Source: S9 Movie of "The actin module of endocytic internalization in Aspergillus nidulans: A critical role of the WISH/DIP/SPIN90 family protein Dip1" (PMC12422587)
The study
The authors label F-actin and actin-associated proteins with fluorescent tags in living hyphae, the tubular cells that grow by extension at the tip, and film them in normal and mutant strains.

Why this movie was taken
It is part of the basic description of F-actin structures over time. It shows one hyphal tip cell expressing Lifeact-GFP, a small F-actin-binding peptide fused to GFP. No mutation or drug is mentioned for this movie. Single panel, inverted greyscale, so darker means more signal. The caption calls it a 4D series (x, y, z, time) at 0.75 frames per second; how the planes were combined is not stated. The printed clock is in min:sec and runs from 00:00 to 01:54. Some frames in the file are repeats, so use the clock for timing. No scale bar is visible. The tip is not marked; the rounded end at the left is presumably the tip.

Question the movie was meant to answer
How do the F-actin structures in a hyphal tip cell behave over about two minutes, and do any change shape, length or position?

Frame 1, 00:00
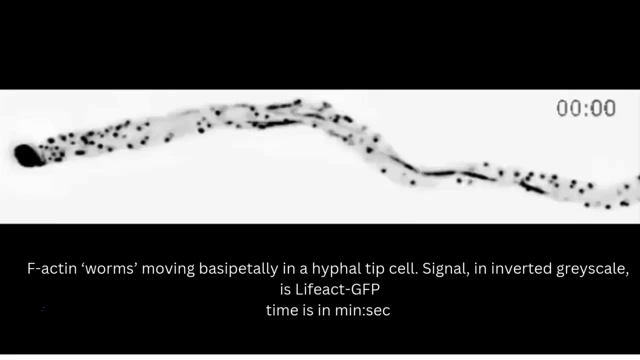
The hyphal tip cell grows by delivering secretory vesicles to its apex, while endocytosis just behind it retrieves excess membrane and recycles proteins. In work on *A. nidulans* and related fungi, microtubules carry vesicles over long distances, and formin-built actin cables with myosin-5 focus them at the Spitzenkörper, the vesicle cluster in the apical dome. Arp2/3-branched actin forms patches at the cortex that drive endocytic vesicles inward, usually concentrated in a subapical collar. Lifeact-GFP binds F-actin in all these structures, so it shows where filaments are but not which nucleator made them.

At the start, F-actin is strongly polarized. The presumed tip holds a large, saturated mass that fills the dome, with a short tail reaching backward. It is bigger than a typical Spitzenkörper spot. It may be endocytic patches crowded into the dome as an apical cap, an arrangement that goes with slow extension in *Neurospora* (PMC12387980), or a dense apical filament network; saturation hides its structure. In other Lifeact movies of this study the dome can be dim, with the patches just behind it. Dozens of puncta, most likely endocytic patches, crowd the region behind the mass and recur more sparsely toward the base. Farther back, elongated structures run along the cell axis, consistent with bundled cables or the "worms" the caption says move basipetally, away from the tip. One frame cannot show motion or growth; the series will test whether these structures travel, lengthen or disassemble, and whether the apical mass persists.

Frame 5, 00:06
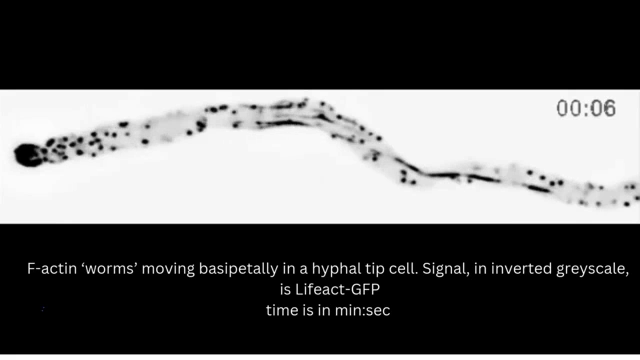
The F-actin bundles already shift away from the tip during these six seconds, while the endocytic patches around them turn over. Each bundle in the chain past the bend moves basally by about a fifth to a quarter of a hyphal width, and the basal end of the thickest mid-cell bundle moves by about a third. Cortical patches that persist nearby do not shift with them, so the cell itself is not drifting. Addition at one end with loss at the other could look similar to transport.

Behind the tip, the pattern of puncta is largely rewritten: some fade, including several along the collar's rear part, and others appear, including a short row farther back, beyond a sparse stretch. In yeast and other fungi, Arp2/3 patches assemble, move inward with the vesicle and disassemble within roughly 10–20 seconds, so this pace fits. With steps of about three seconds, however, a new patch cannot always be told from one that moved.

The apical mass persists, but its rear edge now resolves into lobes and streaks, suggesting that filaments or patches are being rearranged there. The tip does not measurably advance.

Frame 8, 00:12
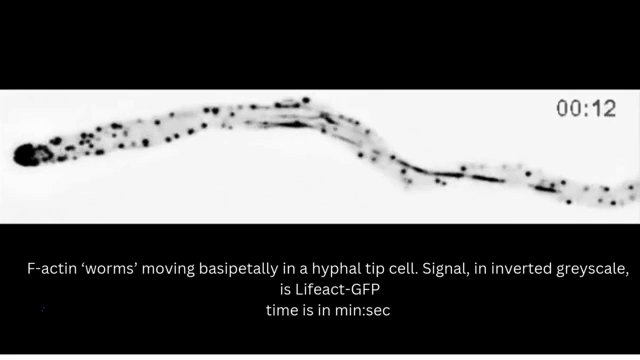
The long F-actin bundles now behave like the caption's worms, both past the bend and in the middle of the cell. The basal-most one has moved away from the tip by roughly a quarter to a third of a hyphal width since 00:06, and the next one by about a fifth, at both ends. The parallel mid-cell bundles shift basally by about the same distance as this second worm, so the movement involves the whole array and not only its basal members. A cortical patch nearby stays in place, so whole-cell drift does not explain this. Motor-driven transport of a bundle or treadmilling within it could both produce such movement.

Meanwhile, new endocytic patches assemble in the formerly sparse stretch behind the collar. Some first appear faintly and are dense three seconds later, many along the cell's edges, as expected for actin recruited to the plasma membrane. A cluster at the rear of this stretch is reduced to a single punctum.

The apical mass persists, but a loop-like array of F-actin now lies just behind it, either short filaments or crowded patches. The tip still shows no measurable advance.

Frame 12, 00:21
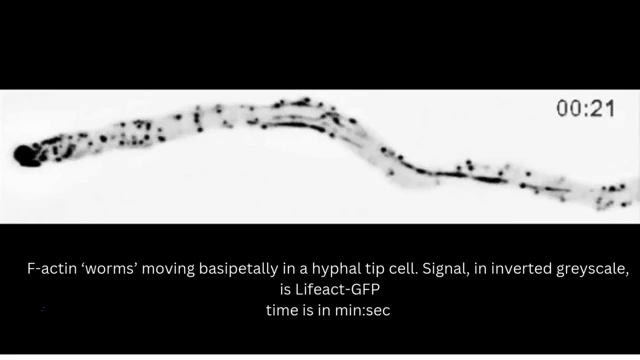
The worms are remodeling as they move, not simply travelling as rigid rods. The basal-most one thins and lengthens over these nine seconds: its basal end advances by roughly half a hyphal width, while a faint strand trails toward the tip. Filaments sliding apart within the bundle, or growth at one end with partial disassembly, could explain this; movement out of the focal planes could add to the fading. The worm ahead of it barely moves, so basipetal movement is not uniform. In the mid-cell array, the dense part of the thickest lateral bundle reaches about half a hyphal width farther basally as it becomes continuous with a punctum beyond its end, while its tip-side end stays put. This is extension or joining rather than travel.

Endocytic patches keep turning over, and they are now clustered: a crowded group lies just behind the dome, and another sits farther back along both cell edges, with fewer between them. This may reflect local bursts of patch assembly. The earlier loop-like array is gone, so it was transient, while the apical mass persists without measurable tip advance.

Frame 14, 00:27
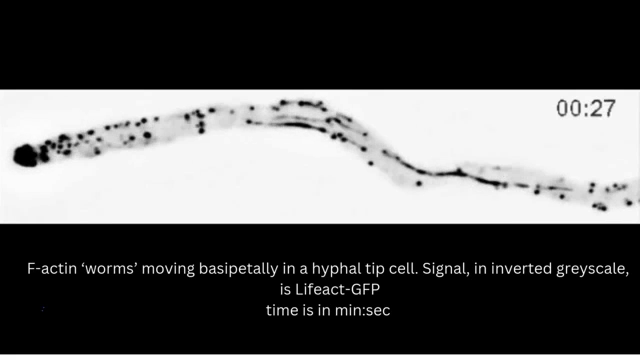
The worms keep remodeling, but their basipetal travel nearly pauses. The basal-most worm's basal end hardly advances over these six seconds, while its body becomes thinner and broken into segments. The next worm's dense basal part also thins without clear forward movement, and the thickest mid-cell bundle shifts only slightly. The second worm remains the basal member of a chain of bundles that has lain nearly end to end since the start. The change is at the chain's tip-side end, where separate puncta give way to a thin strand, so the chain now reaches about half a hyphal width farther toward the tip. Filaments may be joining the chain there, though a strand entering the recorded planes could look the same. Movement appears episodic, which fits intermittent motor pulling or uneven assembly and loss better than steady sliding.

Endocytic patches are rewritten again: the rear group breaks up and puncta now line mainly one edge of the subapical region, while patches beside the worms largely vanish. A short transverse row farther back survives all six seconds, so turnover is not synchronized. The apical mass becomes rounder and loses its short tail, without measurable tip advance.

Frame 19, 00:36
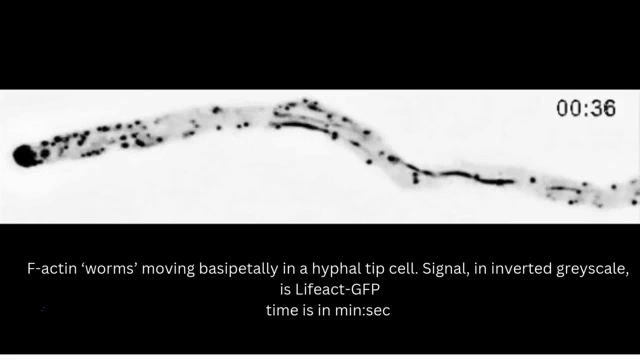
Basipetal movement resumes, and the second worm thickens again. Its dense basal end advances by roughly half a hyphal width in the first six seconds, then stalls. A short strand that lay just ahead of it disappears in the same step, so the worm may have absorbed that strand as well as moved. Bundling of filaments during transport, or assembly at the basal end, could produce the thickening. The chain behind this worm stays nearly continuous, although its tip-side end gathers into a dense spot. The basal-most worm's basal end also advances by about half a hyphal width while its body stays thin; loss of the strand behind it leaves a gap between the two worms. In the mid-cell array, the thickest bundle loses its thin tip-side extension, and its dense part moves little.

The transverse row of patches breaks up within about six seconds, whereas new patches form a tight row along the subapical edge that was nearly bare, and others cluster behind it. Endocytic activity therefore shifts locally around the collar. The apical mass persists without measurable tip advance.

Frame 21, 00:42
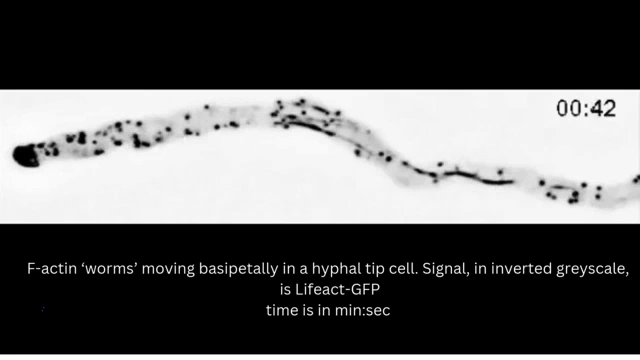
The main worm stalls again at its basal end, this time while losing F-actin. That end stays in place for all six seconds as its body thins, its tip-side strand narrows, and the strand's tip-side end recedes by about half a hyphal width. Net filament loss or unbundling would explain this, though part of it could have left the recorded planes. Movement and bundle thickness therefore seem to vary separately. The thin basal-most worm also persists without clear travel. In the mid-cell array, the thickest bundle shifts only slightly, while a fine strand reaches from it toward the main worm's chain, possibly filaments being redistributed along a shared track.

New endocytic patches assemble around the basal-most worm, so endocytosis is not confined to the collar. In the collar, the tight edge row dissolves within about three seconds to one or two larger patches, while two dense clumps persist, perhaps sites of repeated assembly. The apical mass flattens at its rear, again without measurable tip advance.

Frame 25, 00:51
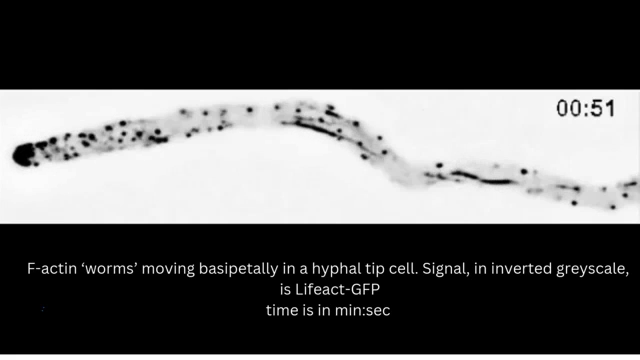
The main worm compacts while its basal end stays put. Over these nine seconds the basal part thickens and the tip-side strand breaks into short pieces, leaving a gap toward the mid-cell array. The loss comes after 00:45. Filaments may be gathering into the basal part, or the tip-side strand may be disassembling while filaments are added basally. Meanwhile the thickest mid-cell bundle travels: its tip-side end moves basally by about half a hyphal width and its basal end by about a third. The thin basal-most worm moves little, so neighbouring bundles move independently at any one time.

In the collar, the two dense clumps become a crowded row beside a ring of patches at 00:45, and both have dispersed by 00:51. This weakens the idea that the clumps were lasting assembly sites. The ring may be cortical patches superimposed in projection, or patches around an internal compartment. The apical mass briefly notches at its rear, then rounds up without measurable tip advance.

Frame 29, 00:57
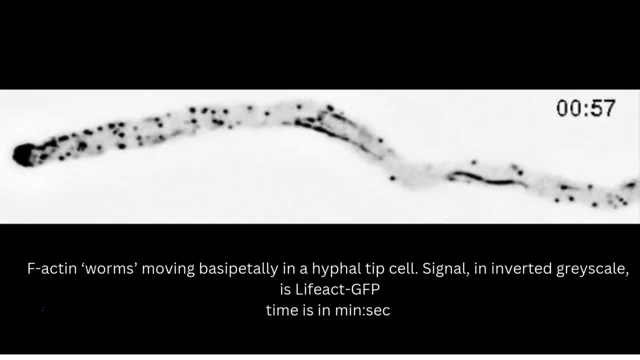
The main worm moves basipetally again, this time by remodelling both ends. Its scattered tip-side pieces thin by 00:54 and are gone by 00:57, while its basal end extends as a fine taper by roughly a third to half a hyphal width. Between them the worm becomes a more continuous bundle. Loss at one end with addition at the other would produce this, as would the pieces being drawn into a sliding bundle; Lifeact cannot separate the two. The short basal-most piece fades, then keeps only a small dense part, so it is probably disassembling or leaving the recorded planes. In the mid-cell array, the thickest bundle thins while a fine, beaded strand runs basally from it, but it stays separate from the worm.

Endocytic patches form a long row along one subapical edge as the collar's rear clump disperses. Small patches also assemble near the basal end of the view. One patch at the bend lasts from 00:54 to 00:57. The apical mass persists without measurable tip advance.

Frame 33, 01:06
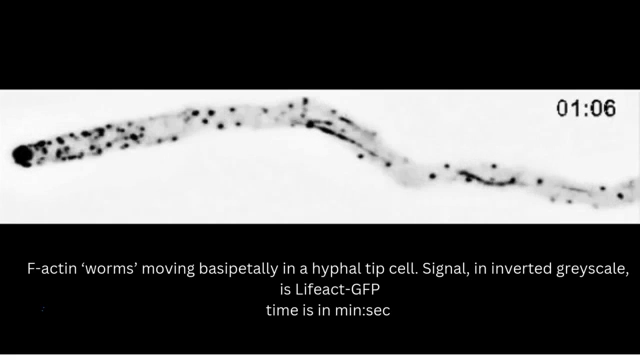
The main worm shortens without advancing, while the thickest mid-cell bundle travels. The main worm's tip-side end recedes basally by roughly a third to half a hyphal width over these nine seconds, but its fine basal taper fades, its dense basal end stays put and its body thins. Net filament loss, or partial unbundling, explains this better than sliding of an intact bundle. In the mid-cell array, both ends of the thickest bundle move basally by about 0.4 hyphal widths, so this bundle is displaced with little change in length even as its thin tip-side part disappears. The basal-most worm is seen again as a faint, thin strand, so it had not simply been disassembled; filaments may have spread out or returned to the recorded planes.

In the collar, endocytic patches merge into larger clumps along one edge, then by 01:06 a new row lines the opposite edge and many small patches crowd the rear, with few beyond. One patch past the bend stays put from 01:00 to 01:06, so some sites outlast their neighbours. The apical mass rounds up without measurable tip advance.

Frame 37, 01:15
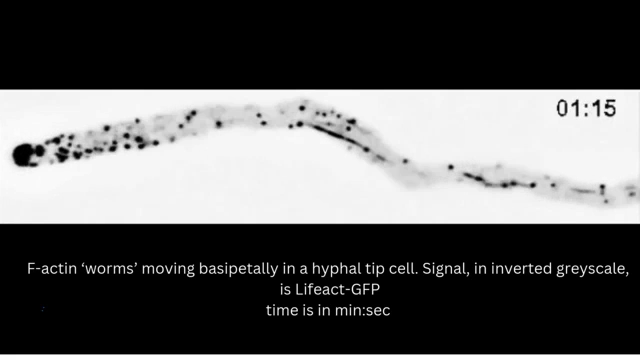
The main worm extends basally again, this time through a thin strand rather than its dense body. The body stays nearly in place through 01:12, then becomes beaded as its tip-side end recedes slightly. By 01:15, a fine strand reaches a punctum just beyond its old basal end. Filament addition or sliding could extend it, but the worm may instead have contacted a patch close to a site occupied since 01:06. The basal-most strand's tip-side end recedes by 01:09 while its basal end shifts less, so shortening contributes to its apparent travel. In the mid-cell array, the thickest bundle moves on by about a quarter of a hyphal width at both ends and becomes interrupted beyond its dense part, while the bundle along the opposite edge gives way to puncta.

In the collar, patches thin out along one edge and form clumps and a row along the other. Two larger patches stay near their sites from 01:09 to 01:15, outlasting many neighbours. Behind the dome, F-actin gathers into a clump that abuts the apical mass by 01:12, then rounds up against its rear, probably merged patches or rearranged apical filaments. The tip does not measurably advance.

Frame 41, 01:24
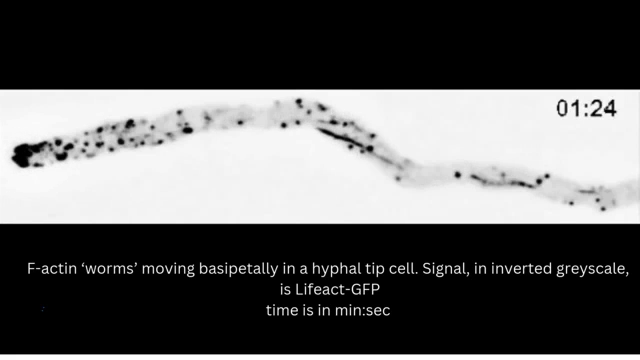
The main worm keeps its newly extended basal end and fills in behind it. Between 01:15 and 01:21 the beaded body and fine strand become a more continuous bundle, while the basal end barely moves and the tip-side end recedes slightly. Filaments probably join or redistribute along the strand. The bundle persists as the neighbouring puncta rearrange, which makes chance contact with a patch a less complete explanation of the earlier extension.

In the mid-cell array, the thickest bundle sends a fine strand into the bend by 01:21, and its dense part moves basally by about a quarter of a hyphal width until it is continuous with a punctum at its end. It therefore lengthens as it travels. The basal-most strand shortens by 01:24, mainly from its tip-side end.

In the collar, the row of endocytic patches along one edge breaks up by 01:21, and patches cluster along the other by 01:24. One clump near the dome becomes a large curved structure, probably merged or overlapping patches. The apical mass becomes lobed at its rear, without measurable tip advance.

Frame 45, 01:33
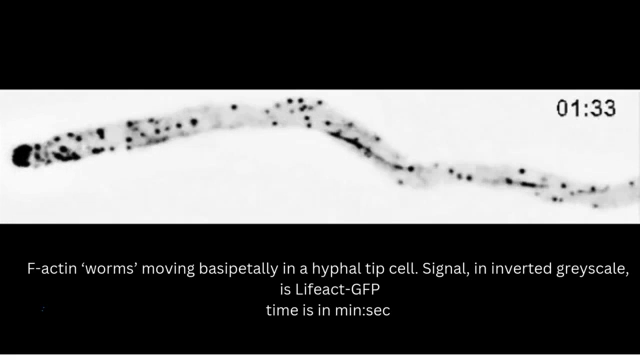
The main worm loses mostly its tip-side half while its basal half moves on. The bundle becomes interrupted by 01:27 and most of the tip-side piece is gone by 01:30, leaving a compact basal rod. The rod itself advances by about a third of a hyphal width, so filament loss behind and forward movement together carry the worm's centre away from the tip. In the mid-cell array, the thickest bundle's tip-side end moves basally by roughly 0.4 hyphal widths while its dense basal end holds, and its fine strand strengthens into a nearly continuous link to a punctum at the bend, so F-actin is probably redistributed basally. The basal-most strand persists, thin and somewhat longer.

In the collar, a patch-poor band opens as sites there disappear without replacement, though its very sharp edge by 01:33 may partly be compression. Clumps on its tip side survive from 01:30 to 01:33, while new patches crowd just ahead of the mid-cell array. The apical mass rounds up without measurable tip advance.

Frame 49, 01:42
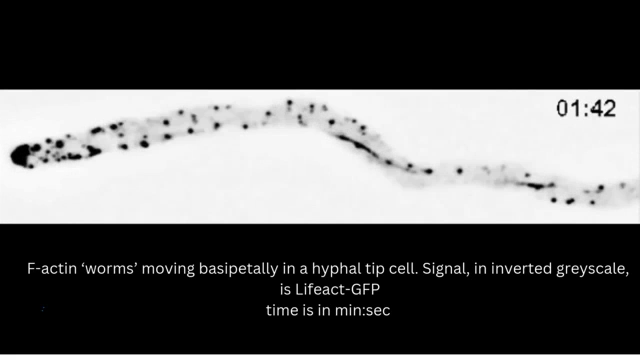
Both worms travel basally together in this interval. In the mid-cell bundle, already on the move, the tip-side end advances by about a third of a hyphal width and the dense basal end by about a quarter, mostly after 01:36. Its fine strand gains roughly three quarters of a hyphal width past the bend, so it lengthens as it moves. It ends at a dense punctum where only a faint one lay at 01:36, so it may have met a patch strengthening there rather than carried its own end forward. In the main worm, the dense rod moves by about a third of a hyphal width without shrinking, and here sliding or balanced addition and loss fits better than pure filament loss behind. The basal-most strand fades to short pieces.

In the collar, short curved F-actin pieces and blurred strands at 01:36 give way to well-spaced endocytic patches along both edges, and the patch-poor band loses its sharp border. A clump on each edge stays near its site for all nine seconds, perhaps through repeated assembly. The apical mass becomes wedge-shaped, without measurable tip advance.

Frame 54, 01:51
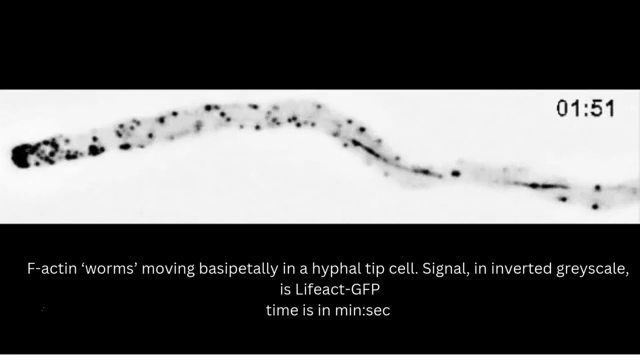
The mid-cell bundle keeps travelling basally while the main worm lengthens. The mid-cell bundle's tip-side end moves by about 0.4 hyphal widths and the basal end of its strand by about a third, so the whole structure shifts with little net change in length. The dense punctum that capped it at 01:42 gives way to a fine taper reaching past that site, so contact with a patch no longer explains the extension well. The next punctum along stays put, which argues against cell drift. The main worm reaches about half a hyphal width farther basally by 01:48 but keeps its dense tip-side end, then fills in without further advance. Filament addition, or sliding apart followed by rebundling, could explain this.

In the collar, two clumps along one edge outlast their neighbours. New endocytic patches form a ring farther back, while a curved F-actin array joined to the apical mass at 01:48 becomes a crowded cluster. These are probably patches superimposed in projection or local assembly around internal compartments. The tip does not measurably advance.

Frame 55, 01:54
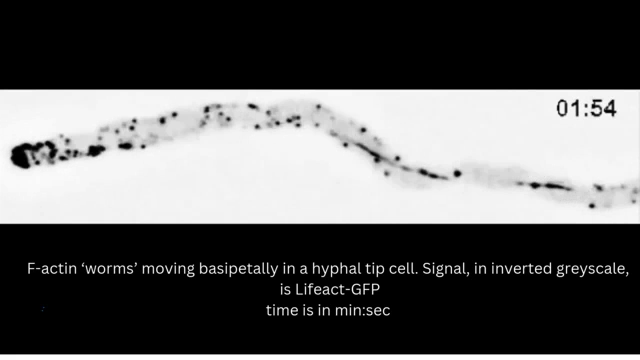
The mid-cell bundle keeps travelling basally while the main worm creeps. The strand at the mid-cell bundle's basal end advances by roughly a quarter of a hyphal width toward a punctum that barely moves, and the dense part behind it shifts the same way at its tip-side end. The main worm becomes more beaded and shifts only slightly at both ends, so small slides and filament remodelling remain hard to separate.

In the collar, the patch ring opens within three seconds as several members fade and one strengthens, which fits a chance grouping of endocytic patches better than a stable structure. The two large clumps along one edge persist beside a newly dense patch, perhaps through repeated assembly. Patches beside the mid-cell bundle also strengthen.

Over the whole movie, the main worm and the mid-cell bundle each moved basally by three to four hyphal widths, in steps and with changes in length and thickness, while most patches turned over within about ten seconds. The apical mass persisted and its front edge advanced by only about a tenth of a hyphal width, so this polarized F-actin turnover accompanied at most very slow growth.

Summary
The hyphal tip cell keeps F-actin polarized while its parts turn over at different rates. A dense apical mass fills the dome throughout (00:00–01:54), changing outline but saturated. It is probably a cap of crowded endocytic patches or a dense apical network. Behind it, puncta, most likely Arp2/3-dependent endocytic patches, are largely rewritten within about ten seconds, and clusters shift between the collar's edges.

Farther back, longitudinal bundles behave as worms, in the middle of the cell as well as past the bend. The main worm starts as the basal member of a chain of nearly joined bundles, which loses its tip-side part by 00:57. It is reduced to a compact basal rod around 01:30 and moves on until 01:54. The thickest mid-cell bundle moves basally from the first seconds, with a slow spell at about 00:21–00:42, and sends a strand around the bend. Each is displaced by three to four hyphal widths, on average about one width every 30 seconds. Filaments are also redistributed, added or lost within the moving bundles.

The front edge of the apical mass advances by about a tenth of a hyphal width in all, while the outline of the cell farther back stays put. Growth is therefore very slow or absent.

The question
The movie answers it largely, for description. The worms change position, length and thickness. Both ends of the main worm and of the thickest mid-cell bundle end far more basally than they began, so tip-side loss alone cannot explain the displacement (00:00, 00:57, 01:24, 01:54). Uneven features inside the mid-cell bundle move basally at nearly the speed of its ends, while neighbouring patches stay put. This favours transport of the bundle over pure treadmilling, though addition and loss at the ends clearly contribute. Other work on *A. nidulans* proposes that detached cables are carried backward along microtubules (PMC4860496); no motor or microtubule is labelled here. Patches appear and vanish within seconds. Following the main worm through joins and losses is an inference, three-second steps limit patch tracking, and no scale bar gives absolute speed.

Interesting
1. Successive bundles use one path: by 01:54 the mid-cell strand occupies the bend that the main worm's chain crossed at 00:00–00:45. A shared track, perhaps microtubules or cortical anchors, could guide them. Confidence is moderate for the path and low for its cause. In this study's formin *sepA1* movie the bundles are missing while patches remain, so the worms are probably formin-dependent. Image tubulin with Lifeact, depolymerize microtubules, and test myosin mutants.

2. Some sites hold F-actin longer than most patches or are used again. A punctum just past the bend is dense at 01:21–01:30, gone by 01:36 with neighbours on either side, and dense again at 01:42–01:54; a collar clump lasts from about 01:36 to the end. They could be endocytic hotspots, stalled patches or another actin structure. Confidence is moderate for reuse and low for identity. Co-image fimbrin or Arp2/3 with an early coat marker at faster rates.

3. The apical mass stays large while the tip hardly extends. In another Lifeact movie of this study, patches fill a dim dome as the tip stops advancing, and in *Neurospora* an apical cap of patches goes with slow extension and a subapical collar with faster growth (PMC12387980). This tip may therefore be slow or paused. High Lifeact levels, which can reduce actin dynamics (PMC4860496), are another possibility. Confidence is moderate for the link with slow growth and low for the mass's identity, because of saturation and a single cell. Compare growth rate with unsaturated apical signal across many tips, using fimbrin and tropomyosin as separate markers of patches and cables.

